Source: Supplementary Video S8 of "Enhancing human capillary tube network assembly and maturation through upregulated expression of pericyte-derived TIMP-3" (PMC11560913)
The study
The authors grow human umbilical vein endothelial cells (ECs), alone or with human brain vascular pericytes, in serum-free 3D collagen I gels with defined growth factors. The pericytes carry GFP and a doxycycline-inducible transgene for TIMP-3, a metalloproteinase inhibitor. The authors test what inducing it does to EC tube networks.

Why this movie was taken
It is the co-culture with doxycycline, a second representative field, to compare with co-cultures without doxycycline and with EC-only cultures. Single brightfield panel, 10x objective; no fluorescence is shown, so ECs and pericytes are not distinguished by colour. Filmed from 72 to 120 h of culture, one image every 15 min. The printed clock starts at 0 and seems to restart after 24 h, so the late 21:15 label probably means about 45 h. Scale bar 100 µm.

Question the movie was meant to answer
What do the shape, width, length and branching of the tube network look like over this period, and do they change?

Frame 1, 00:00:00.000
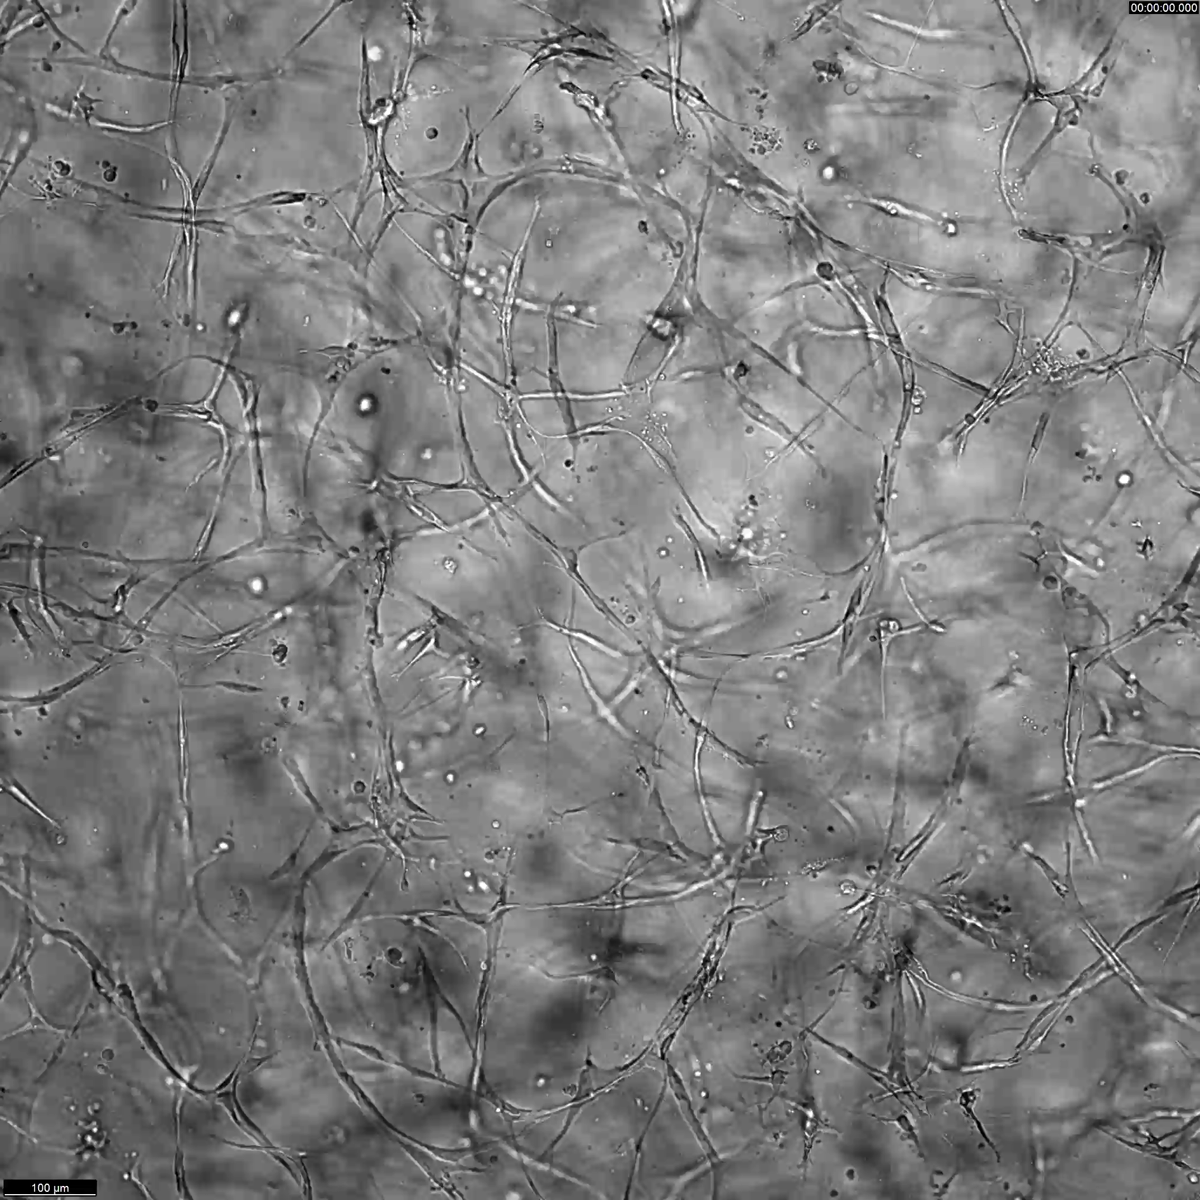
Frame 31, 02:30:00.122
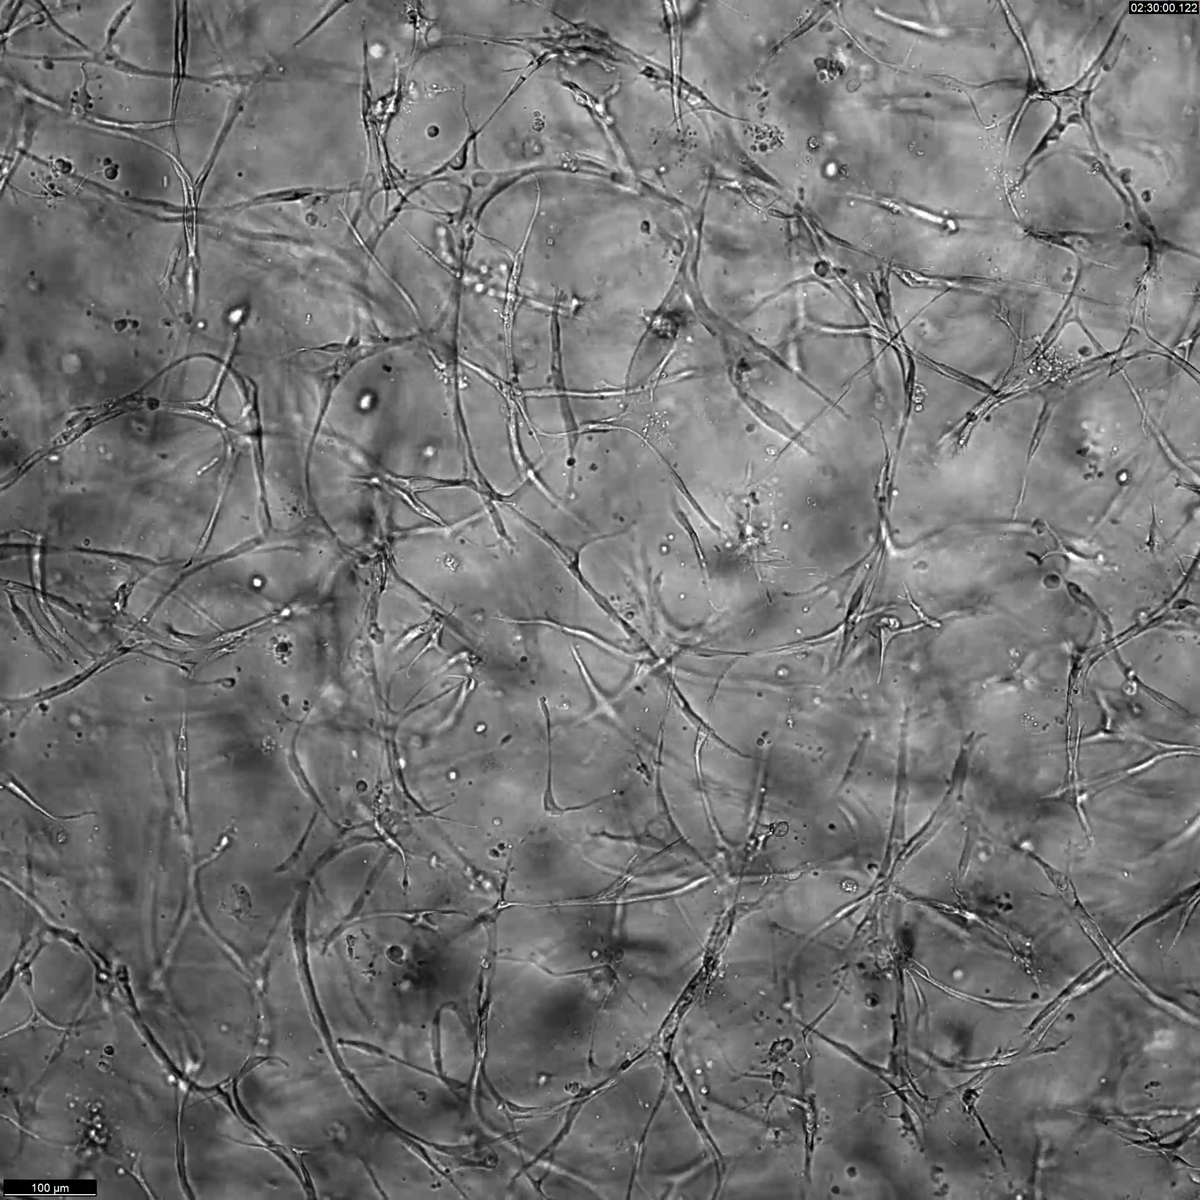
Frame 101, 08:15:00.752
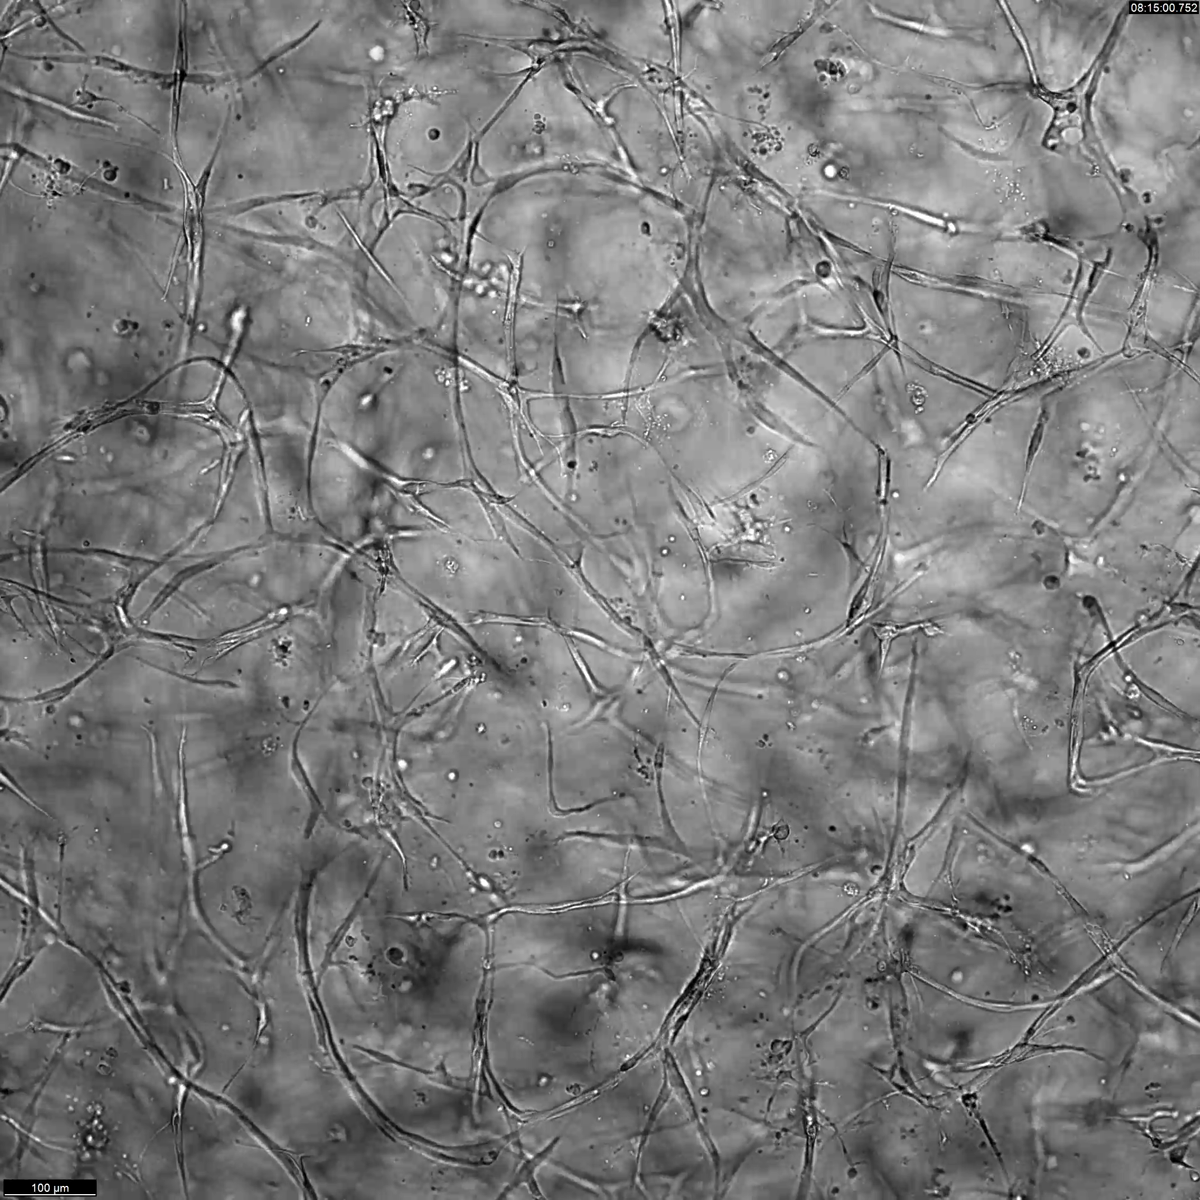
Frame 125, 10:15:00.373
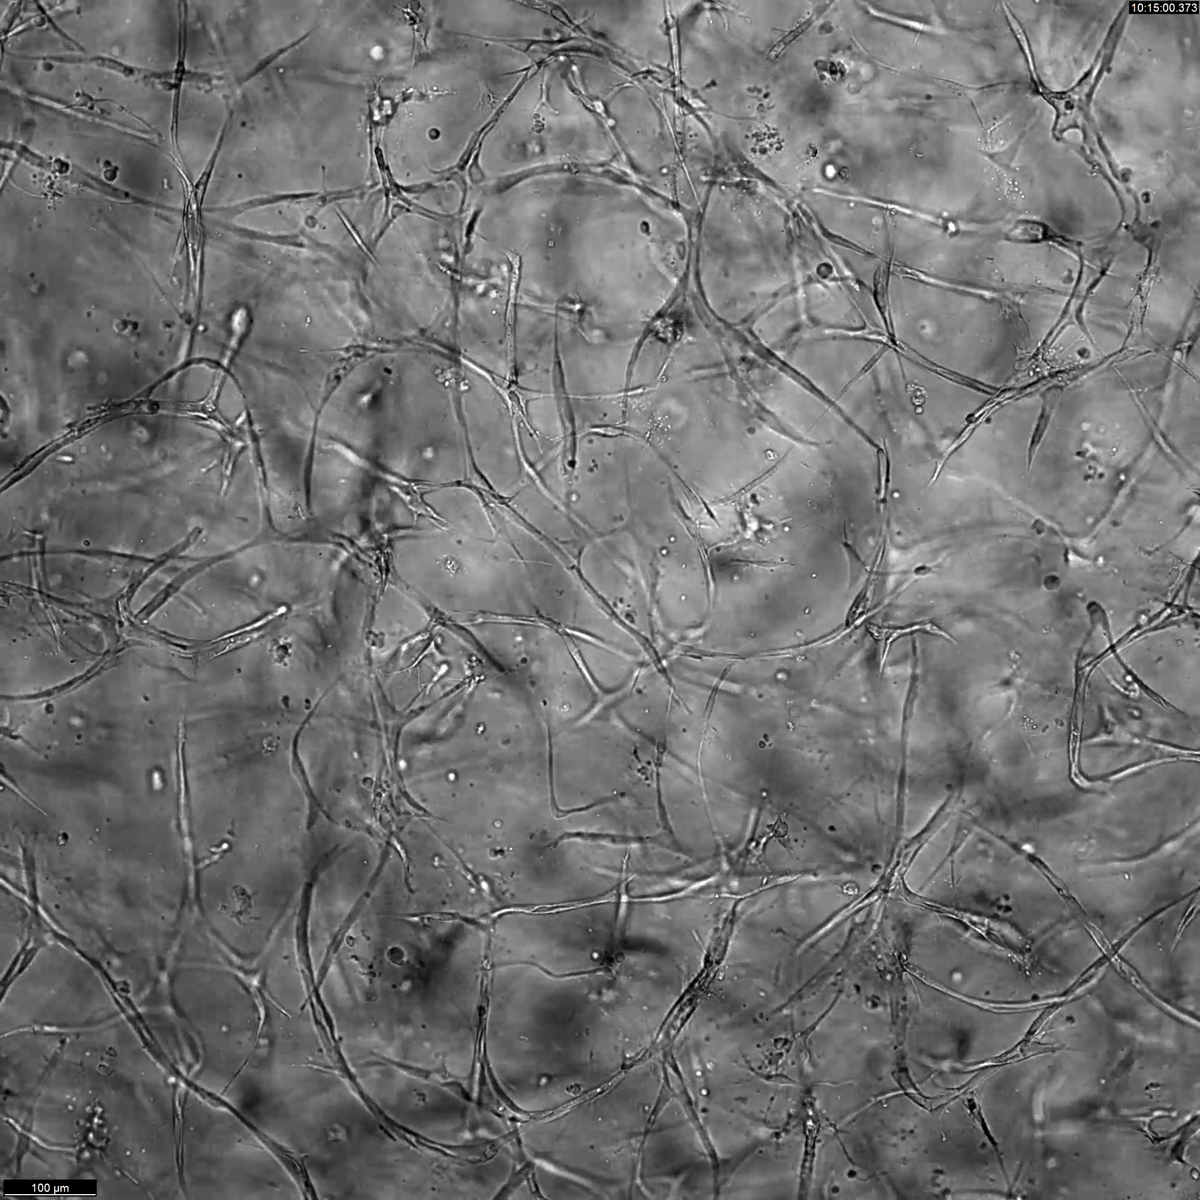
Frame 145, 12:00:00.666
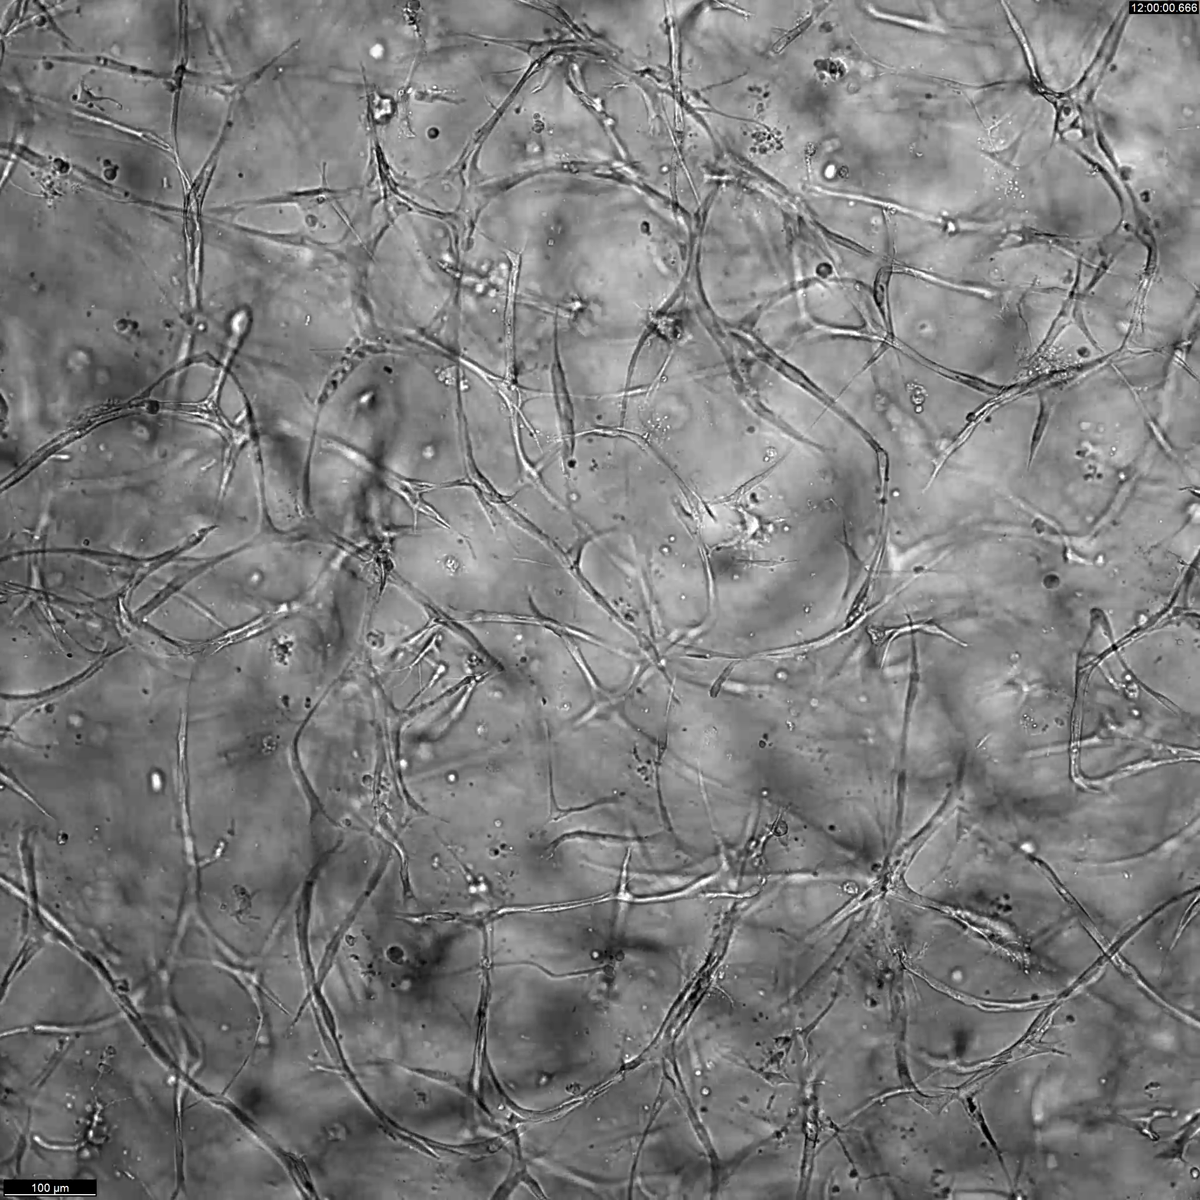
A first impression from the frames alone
The lost trunk is replaced between roughly the same sites but along a straighter course, so the sites may be reused without the original route. Seen: the original trunk bows right and runs almost against a small fixed cluster of round bodies. Its upper stretch disappears by about frame 78-94. The strand continuous by about frames 482-511 joins roughly the same upper node and lower trunk, but runs nearly straight and leaves a clear gap, probably a few tens of µm, to that cluster. This qualifies the simple 'old tunnel' explanation in my notes: the end junctions may be the remembered features, or a cell may have re-entered the tunnel and then been pulled out of it by tension. A faint strand rising from below is visible before the join, so an out-of-focus survivor is also possible.

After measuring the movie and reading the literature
Lost tube replaced by straighter off-route strand
In one place in one movie, a capillary-like strand let go at its lower end and pulled back, and about 15 hours later a new strand grew up from the same lower junction, began on the old line, then ran up to about 35 micrometres to one side of it.

The decisive tests, a z-stack, cell labels and staining of the old tunnel, do not exist for this field. What follows is one event in one movie.

The first reader's observation holds. In this doxycycline-treated co-culture a trunk on the right bows so that it touches a fixed cluster of round bodies. Its lower end comes free about 4 h into filming, and the rest thins and retracts upward past the cluster, leaving a wisp by 10-11 h. For roughly 15 h the gap holds no in-focus strand. A process then leaves the lower junction at 24-25 h and meets the upper crossing at 40-42 h.

Drift is at most 2 px, so routes can be compared. From y=375 to 445 the new strand lies 10-35 µm left of the old one, and it bows about 5 µm against about 21 µm. The upper route was not reused.

Three measurements qualify this. First, the new tip starts on the old line (x=895-897 at y=460-470) and later lies about 6 px left; weak dips on the old line at y=435 leave a small opening for brief re-entry higher up. Second, a blurred band already crossed the new course at y=405-430 before the tip arrived. Above that it runs beside the new strand, so it may be a neighbour, but joining or following it is a serious rival (about 0.3). Third, "the same sites" is only half right: other tubes held the lower junction all along, and the upper meeting points differ by about 17 µm at y=345, although the trunk higher up shows no consistent shift.

I read this as ordinary sprouting remodelling (about 0.55). One other strand growing into the same junction looks equally straight, so straightness needs no special cause. Tension, tunnel use, junction identity and cell type are untested. I found no like event in the half of Video7 that I viewed; the other movies were not searched for it by eye.

The passages and figures I opened (Figures 2, 3, 5) do not report strand replacement; Figures 1, 4, 6 and the two supplementary images were not opened. Regrowth by new sprouts rather than through abandoned sleeves is known in cornea (PMC6863948), and tunnels as spaces for remodelling are this group's established idea (PMC9441561). A pixel test gave a small excess of refilling in vacated tracks in all five movies of a check, larger in the two doxycycline co-cultures, but barely beyond its null in this movie and open to focus artefacts. Low interest.

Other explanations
1) Composite, about 0.3: a lower sprout joined an out-of-focus strand already at y about 405-430 that later came into focus. For: band at x=885 before arrival; upper half starts blurred and sharpens. Against: above y=400 the band lies 8-9 px left of the new strand and a trace at x=870 persists beside it. A whole-length survivor is less likely: y=435-480 was empty and filled from below.
2) Old tunnel re-entered, then pulled straight. As the whole account, about 0.08: y=435 is first occupied clearly at the displaced place, though the weak dips on the old line leave a small opening. As a contributor to the lowest stretch only it is compatible with the best reading: the tip starts on the old line and slides about 6 px.
3) End sites remembered, about 0.05. The lower site was never vacated; the upper meeting point differs by about 17 µm at y=345, though the trunk above did not clearly move.
4) Drift or registration artefact, below 0.02.
5) New strand is a pericyte process rather than an EC tube: cannot tell; this field has no GFP. Compatible with 1 or the best reading.

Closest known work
Nearest opened: PMC6863948, Mukwaya 2019, rat cornea. After 30 days of regression, regrowth came from new sprouts on persistent vessels, not through empty basement membrane sleeves lying nearby. Same: regrowth beside, not in, the abandoned track. Differs: in vivo, perfused, stained sleeves, weeks of regression. It cites tumour work with sleeve reuse after 7 days.
PMC9441561 (opened), review from the same group: tunnels in collagen let ECs and tubes migrate and remodel. No route-by-route replacement in the passages read.
PMC11767722 (opened): sprouting and pruning of HUVEC networks over weeks; no route comparison in the passages read.
Abstract only: PMC8484481, collagen fibres guide regrowing capillaries in zebrafish fin; PMC3795766, new sprout connects, then an older branch detaches. PMC2788982 could not be opened.
Left as new: one in vitro time-lapse example in which the new strand starts on the old line and then leaves it.

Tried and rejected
Drift as cause: rejected. The reader's refutation (centrelines within a tube width): not met for y=375-435, but met for the lowest stretch when the tip first appears. Strand always there at another depth: rejected for y=435-480, open for y=405-430. Automatic old trace below y=455: discarded. Shift of the upper node: supported at y=345, not at y=300-320. Ridge-refill memory test: weak and focus-confounded. Video10 as a GFP view of this strand: rejected, it shows the Video7 field.

